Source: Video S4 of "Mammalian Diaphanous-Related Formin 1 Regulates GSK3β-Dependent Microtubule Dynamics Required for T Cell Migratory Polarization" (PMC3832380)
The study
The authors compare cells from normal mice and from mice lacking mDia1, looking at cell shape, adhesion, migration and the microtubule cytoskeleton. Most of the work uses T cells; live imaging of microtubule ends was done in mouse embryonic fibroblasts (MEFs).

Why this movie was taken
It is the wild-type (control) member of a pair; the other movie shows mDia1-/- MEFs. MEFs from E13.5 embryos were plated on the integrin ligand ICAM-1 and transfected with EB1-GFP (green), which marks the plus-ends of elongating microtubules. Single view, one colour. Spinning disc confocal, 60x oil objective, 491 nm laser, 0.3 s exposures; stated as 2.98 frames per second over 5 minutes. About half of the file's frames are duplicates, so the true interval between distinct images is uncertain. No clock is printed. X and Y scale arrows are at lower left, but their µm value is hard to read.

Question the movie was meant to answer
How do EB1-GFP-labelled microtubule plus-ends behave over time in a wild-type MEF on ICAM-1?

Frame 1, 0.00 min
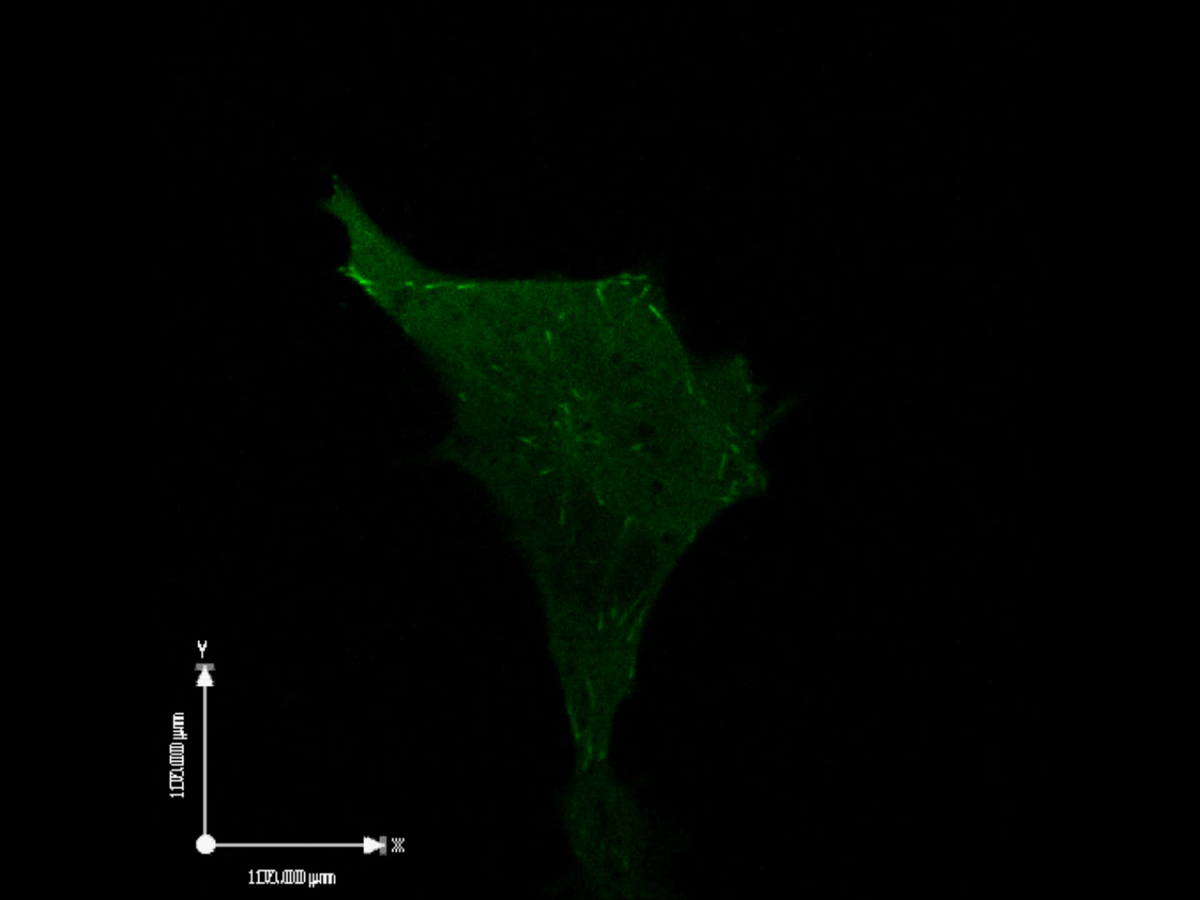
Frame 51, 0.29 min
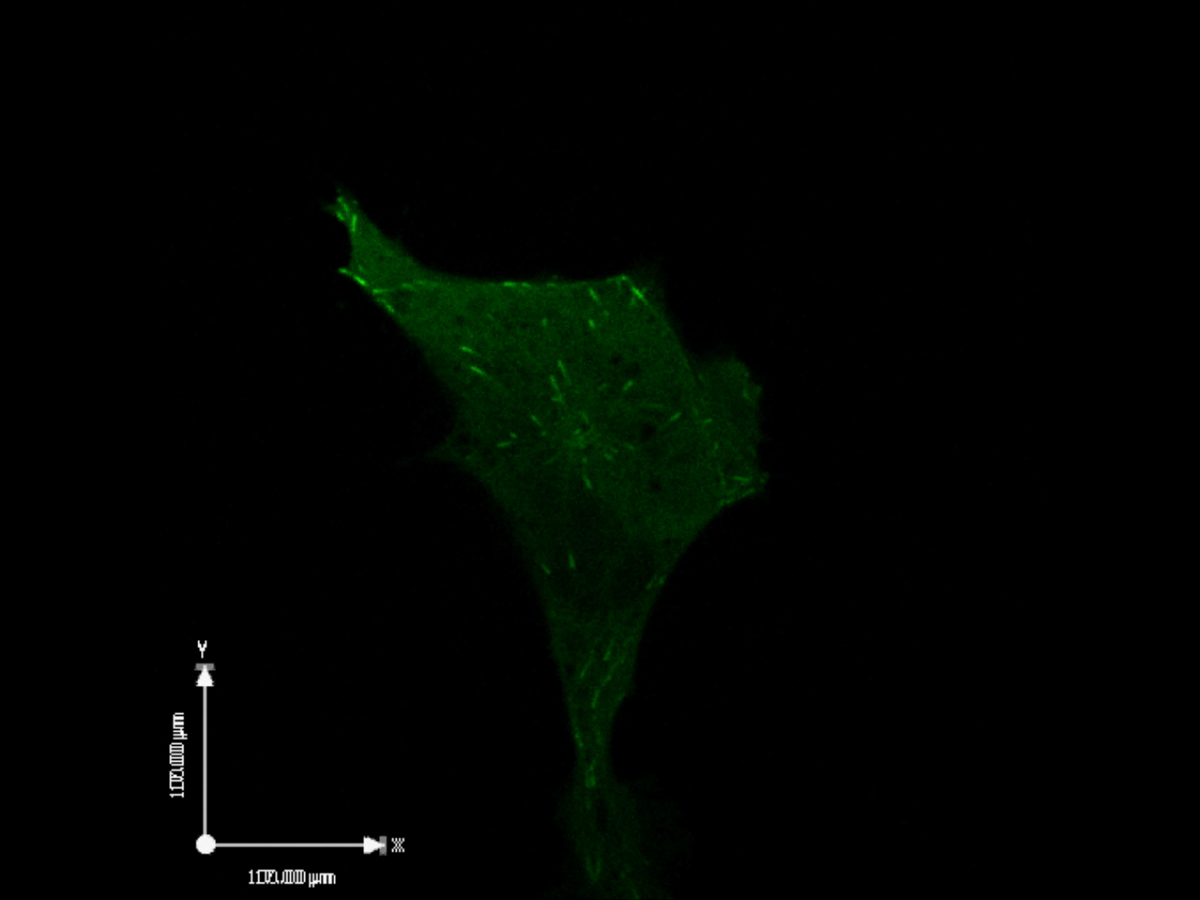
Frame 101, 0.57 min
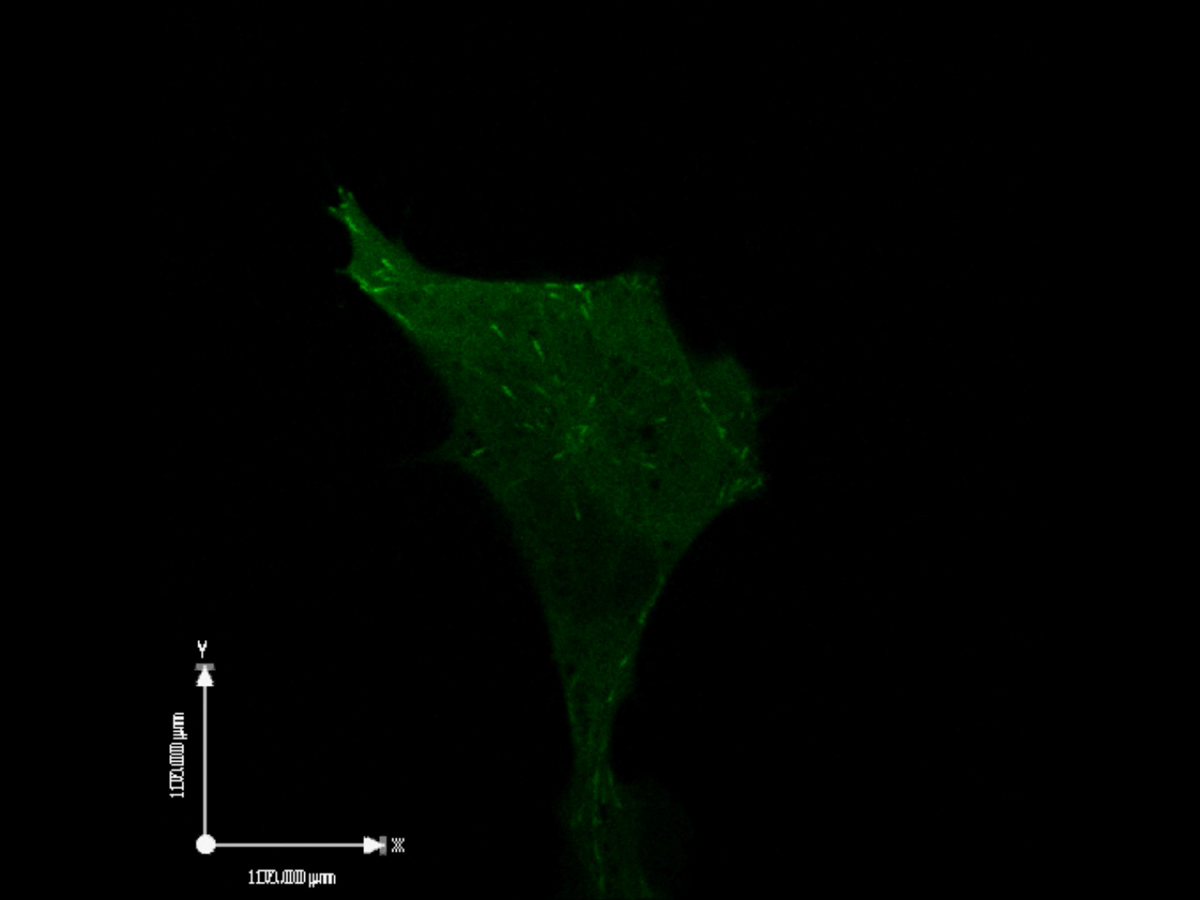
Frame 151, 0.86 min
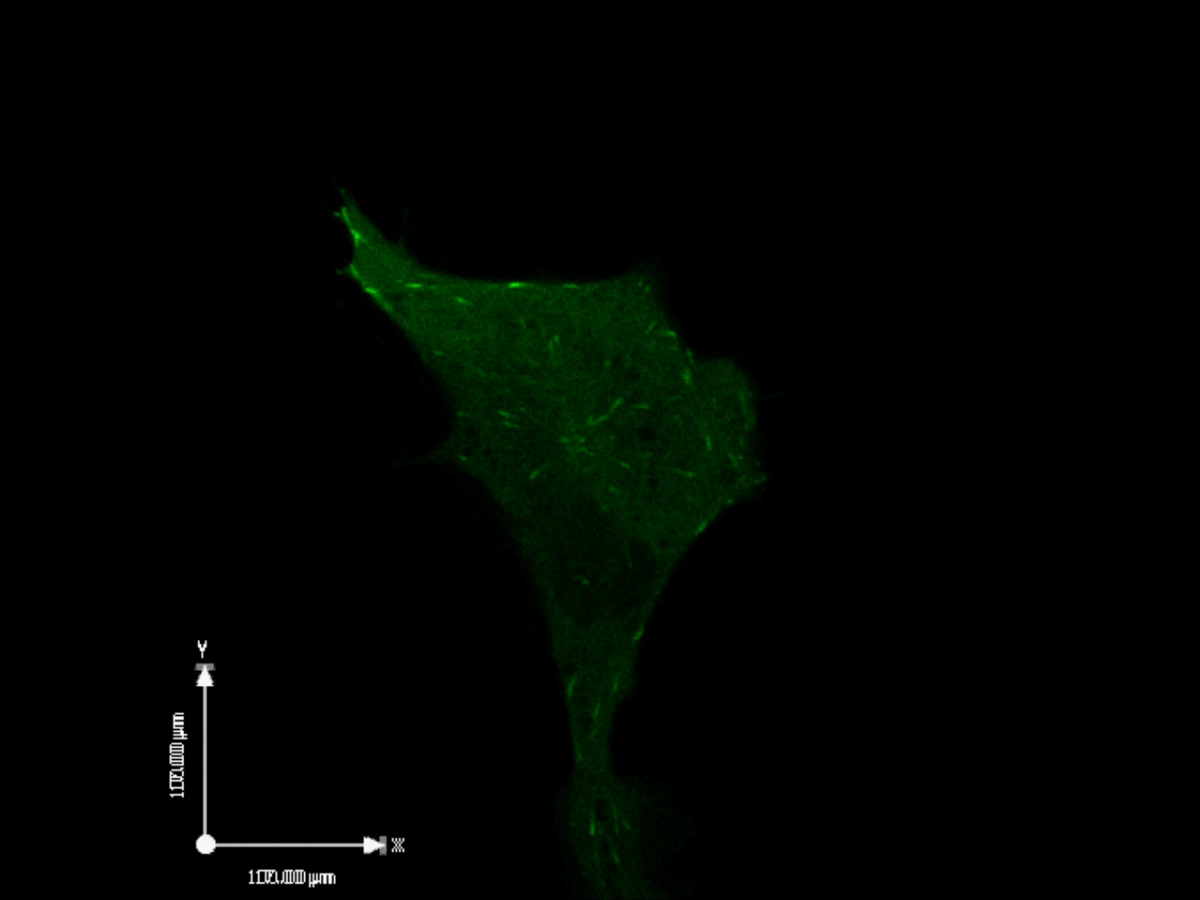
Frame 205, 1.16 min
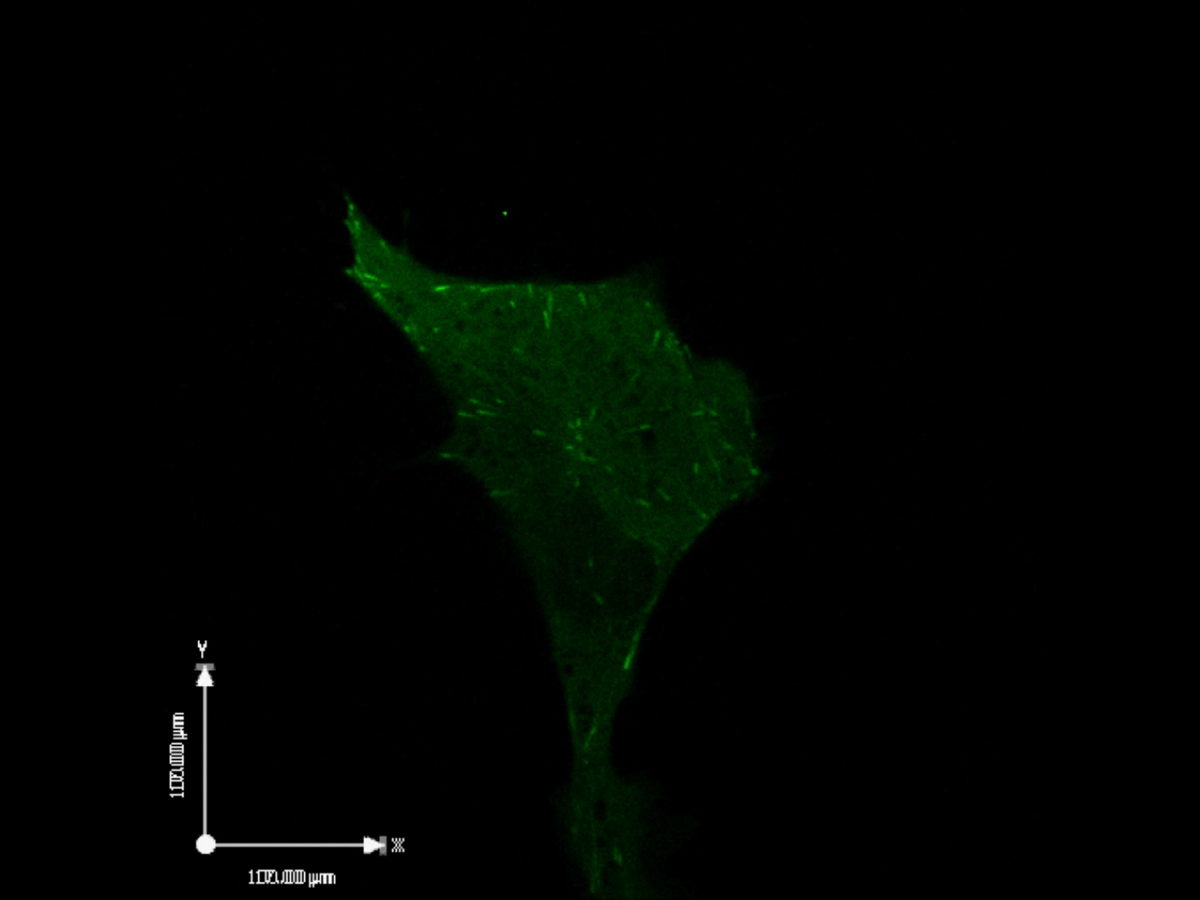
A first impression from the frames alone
Edge-aligned microtubule growth leaves the membrane and runs as a straight chord across the base of the process. Seen: EB1 signals along the upper margin do not simply follow the outline where it curves up into the upper process. They continue almost straight across the base, inside the cell, toward the basal spike (clear at 0.00, 1.28-1.57, 2.85-3.00 and 3.71 min). Comets use this line repeatedly over five minutes although single tips come and go. The notes treat the alignment mainly as tips turning at the edge. Inference: a membrane barrier alone would not hold tips on a line that departs from the membrane, so an internal track is likely, such as a contractile actin cable or long-lived microtubules ending at an adhesion near the basal spike. Established: microtubules in other fibroblasts can follow actin bundles toward adhesions. mDia1 builds actin filaments, so this route would be a specific feature to look for in the mutant.

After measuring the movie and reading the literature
Microtubules cut straight across a cell corner
In one mouse fibroblast, growing microtubule ends that run along a straight side keep to nearly the same line after the cell outline curves away; whether a hidden cable guides them or they simply grow straight cannot be settled from this movie.

The tests that would decide the cause cannot be run here: actin, tubulin and adhesions were not imaged, and there is one wild-type cell. What follows separates what is seen from what is guessed.

Seen: growing microtubule ends collect along the straight upper margin of this fibroblast. Where the outline turns up into the process, most ends do not turn with it. They continue across its base toward the spike and the opposite margin, in projections and single frames and in the kymograph throughout the movie. Their median distance from the membrane grows from 6-10 px to about 50 px, while their position relative to the extrapolated edge stays within 5-14 px. Of 38 tracks there, 32 lie near the line or on its body side, 5 on the membrane side and 1 crosses, by a lenient count. The band fans out as it goes, and only one automatic track spans the departure unbroken. The observation stands for this margin of this cell.

Untested: why. The first reader argued that a membrane cannot produce a line that leaves it. That is unsound, because a stiff polymer sliding along a straight wall should go straight when the wall bends away. Evidence for an internal cable is suggestive only. By eye, some tips arriving from the centre stop or flatten at the line, and a faint dark line lies just outside the comets in 4 of 6 time windows. Against it, 4 of 11 approaching tracks pass the line undeflected near the spike. Only 1 of the other 7 turns, possibly at the real edge. The dark line beats the 90th percentile of in-cell controls in 2 of 6 windows and their maximum in none. I put a cable, probably actin, at about 45% and plain straight growth at about 35%.

The one mDia1-/- cell shows a looser, partly similar pattern, with tracks also entering its lamella. This gives no support to an mDia1-specific route, but 1 cell per genotype cannot rule it out.

The paper uses these movies only for growth, shortening and pause rates; nothing examined describes the geometry. Guidance along actin stress fibres is established, the nearest opened paper being PMC4058111, as is zippering at cell borders (PMC5093320). Only the geometry is left as new, and one possibly closer paper could not be opened. An actin marker would settle it.

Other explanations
1. Straight growth with no track, about 35%. Microtubules are stiff (millimetre persistence length in vitro; abstract), so tips sliding along a straight edge should go straight when it bends OUTWARD; the first reader's argument that a membrane could not give this line is therefore unsound. For: collinear with the edge, heading SD 13-17 degrees, position SD growing from 3-5 to 8-18 px; 4 of 11 approaching tracks pass undeflected. Tips coming from the body side also make a one-sided count expected. Against: tips seen to stop or flatten at the line, and the faint dark line.
2. Long-lived microtubules or bundling as the track, about 15%. For: a persistent median EB1 ridge along the edge, continuing faintly into the chord in the first half. Against: repeated comets alone could make it.
3. Thickness or height step, about 5%. For: the dark line could be a groove. Against: comets are visible on both sides.
4. Drift or projection artefact: not supported; seen in single frames and after per-frame refitting.
5. mDia1-specific route: no evidence for it; the one mDia1-/- cell has a partly similar arrangement, but 1 cell per genotype cannot show independence either.

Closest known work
Nearest opened: PMC4058111: EB3 tips guided along actin stress fibres in NIH3T3 cells expressing GAS2L1; it also states that cells without MACF1 lose such guidance. Same: fibroblast plus-ends following actin bundles. Differs: actin imaged, linker overexpressed. What is left as new here is only the geometry: a band continuing a free edge inside the cell, in one cell, without actin shown.
PMC5093320 (opened): EB1 comets zipper along the cell border at shallow angles and undergo catastrophe at steep ones; a real membrane there.
PMC6823166 (review, opened): actin guides growing microtubules to adhesions via MACF1/ACF7, GAS2-like proteins and EBs; it cites Huda et al. 2012, 'Microtubule guidance tested through controlled cell geometry' (PMC3575711), possibly closer, but not readable here.
PMC5476826 (opened): ACF7 targets microtubules to focal adhesions.
PMC4790857 (abstract only): microtubule persistence length and bending.

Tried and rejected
Drift or projection as the cause: rejected by per-frame refitting. Tracks mainly following the curved membrane: rejected, 5 of 38 lie on that side. A strictly narrow wire: rejected, the band fans. The dark line as proof of actin: rejected, above the control maximum in 0 of 6 windows. The one measured turn as proof of an internal barrier: withdrawn, because it may have happened at the real edge. A claim that tips treat the line like a membrane: withdrawn, 4 of 11 pass it. mDia1 independence: withdrawn, 1 cell per genotype, by eye. Speeds in um/min: abandoned, scale and interval of S4 uncertain.

